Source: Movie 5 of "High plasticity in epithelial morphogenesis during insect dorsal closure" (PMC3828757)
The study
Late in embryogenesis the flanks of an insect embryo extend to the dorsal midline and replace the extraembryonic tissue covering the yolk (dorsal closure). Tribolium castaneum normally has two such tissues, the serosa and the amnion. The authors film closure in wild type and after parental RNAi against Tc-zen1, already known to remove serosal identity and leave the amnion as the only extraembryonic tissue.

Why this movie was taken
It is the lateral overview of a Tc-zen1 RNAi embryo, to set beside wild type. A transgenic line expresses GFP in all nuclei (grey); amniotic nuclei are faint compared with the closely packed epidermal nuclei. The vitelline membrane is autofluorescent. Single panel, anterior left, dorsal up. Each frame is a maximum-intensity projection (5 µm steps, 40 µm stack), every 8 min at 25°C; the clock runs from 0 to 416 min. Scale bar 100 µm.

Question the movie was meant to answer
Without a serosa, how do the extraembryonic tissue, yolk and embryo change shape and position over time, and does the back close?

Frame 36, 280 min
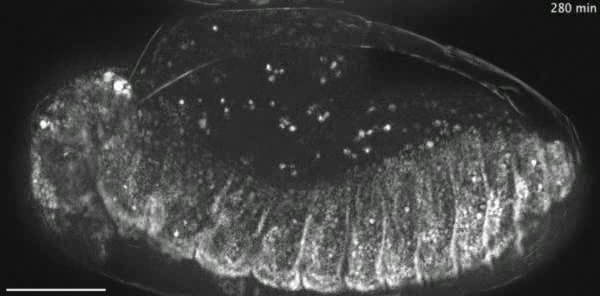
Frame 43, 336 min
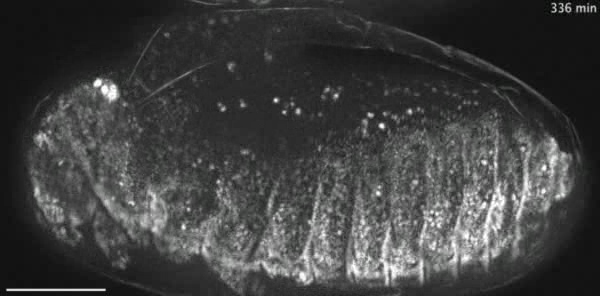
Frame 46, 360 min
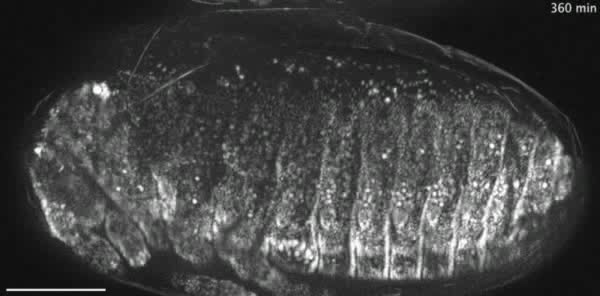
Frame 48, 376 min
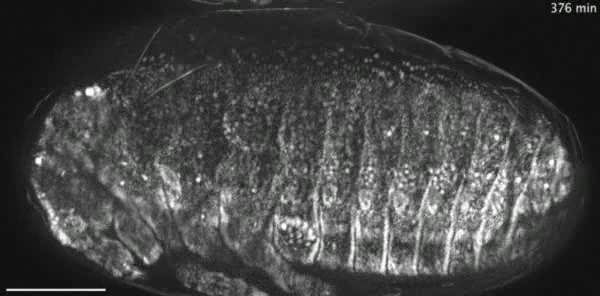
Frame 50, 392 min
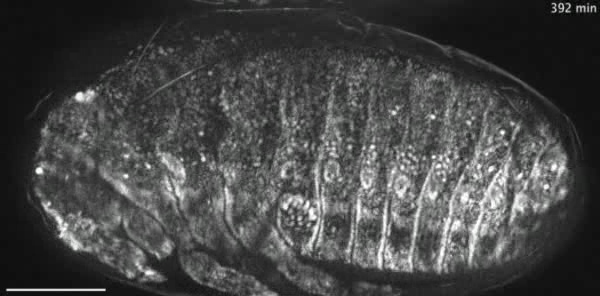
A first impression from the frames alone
Flank acceleration begins before the bulge collapses. Frames: the same bright flank bodies can be followed through the surge. They speed up between about 304 and 336 min, reach roughly 10 µm per 8 min by 328-336 min, and climb fastest (about 1.7 µm/min) at roughly 344-368 min. The bulge is still recognisable at 336 min and fades by 360 min. Inference: if acceleration comes first, removal of the bulge cannot be its only cause; flank movement or body flexure may help squeeze the bulge inward, and its lowering may then remove resistance in a second, faster phase.

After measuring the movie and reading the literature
Flank surge does not clearly precede bulge loss
In one beetle embryo lacking the serosa, the flank speeds up when the reader said, but the yolk bulge behind the head had already been shrinking before that, and part of the surge looks like the trunk rolling inside the eggshell, so the movie does not show the flank leading the bulge collapse.

When the serosa is missing, the beetle's amnion pushes up a bulge of yolk behind the head. The first reader saw the flank of one such embryo speed up while the bulge was still visible and suggested that the moving flank helps squeeze it inward.

What could not be tested comes first. The far flank is hidden, bulge height cannot be read, and frames are 8 min apart, so neither the exact order of events nor a roll can be proved.

The flank speeds are right. Patches creep at a few tenths of a µm/min until 304 min, cover about 9 µm in 328-336 min and reach about 1.8 µm/min at 352-368 min.

The comparison with the bulge is misleading. A kymograph shows the rear edge of the bulge moving forward from early in the movie. Its length at one level falls from about 255 to 194 µm by 304 min and 163 µm by 336 min. When the two accelerations are fitted, the bulge bends first in 4 of 6 comparisons and the flank in 2 of 6, so their order is unresolved. In the only other treated embryo where it could be tested (1 of 1), forward flow of the bulge region peaks at 370-525 min and the flanks converge from 530 min.

The surge also needs caution. At 168-296 min the flank gains on slower bodies ahead of it, as closure should. At 336-376 min most visible levels, from those bodies to near the ventral margin, turn at about 10-12 mrad/min, and legs and pleuropodium turn into view. I infer a trunk roll as the main component, at about 60%. Against it: the head does not roll; in the first surge interval bodies ahead lag the flank; thoracic speed falls ventrally; the last 40 min are not rigid; the other treated embryo closes symmetrically. Fast bilateral closure with ventral unfolding remains possible at about 35%.

The source paper already describes forward bulge migration, its resorption aided by flexure, and a fast phase (Figs 1, 4, 6). A later paper notes rare rotation during dorsal closure, 4%. The reader's refuting conditions are partly met: the bulge shrinks in length before the surge, and rolling is likely but unproved. Flank-first remains a minority reading that this movie does not support. A link between bulge loss and a trunk twist is one-embryo speculation.

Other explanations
1. Ordinary bilateral fast phase with sheet-like flank and ventral unfolding, main component (about 35%). For: the paper's smooth fast phase; no head roll; the items listed against rolling. Against: bodies ahead of the flank move at the same angular rate from 344 min; near-ventral tissue hardly lags.
2. First reader: flank accelerates first and squeezes the bulge inward (about 5-10%). For: flank rises by 312-320 min with a bulge still present; flank break earlier in 2 of 6 fits and in 1 of 2 threshold comparisons. Against: rear edge was already retreating; bulge earlier in 4 of 6 fits; Movie 6 has bulge-region flow first.
3. Bulge removal releases the flank, or flexure drives both: not distinguishable. Order in Movie 6 fits; head displacement is gradual over the whole movie, so a common cause is possible.
4. Tracking artefact as cause of the surge (<3%): correlations mostly >0.6 and consistent over many patches; eggshell lines fixed.

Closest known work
PMC4786423 (eLife 2016, opened by word search): Tribolium embryos often rotate about the long axis in early germband extension (59%); a figure note says moderate rotation occurred rarely during dorsal closure (4%), while the main text says there is no counterpart rotation later. Same: long-axis rotation at this stage. Differs: not this embryo, not tied to a bulge.
PMC3828757 (source, opened): bulge migration, flexure, fast phase.
PMC11274815 (opened by word search): Tc-zen1 knockdown tissue identity; passages returned have no bulge-flank timing.
What is left as new: only a timing measurement in one embryo and an unproven roll in it.

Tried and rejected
Rear edge at y80-92 is invalid after frame 41 (flank enters the band) and was dropped from the order count; y42-72 is invalid after frame 45. First tracker capped and rerun. Movie 6 bulge edge was not clean in kymographs, so amnion flow was used. Movie 6 changes from 5 to 10 min frames at 530 min; times were converted. Several Movie 6 and wild-type Movie 3 single-patch tracks were poor (correlation down to 0.38); Movie 3 is not used. Flexure was not timed against the flank. A first draft put rolling at 70% and did not list the fits that favour flank-first; both are corrected here.

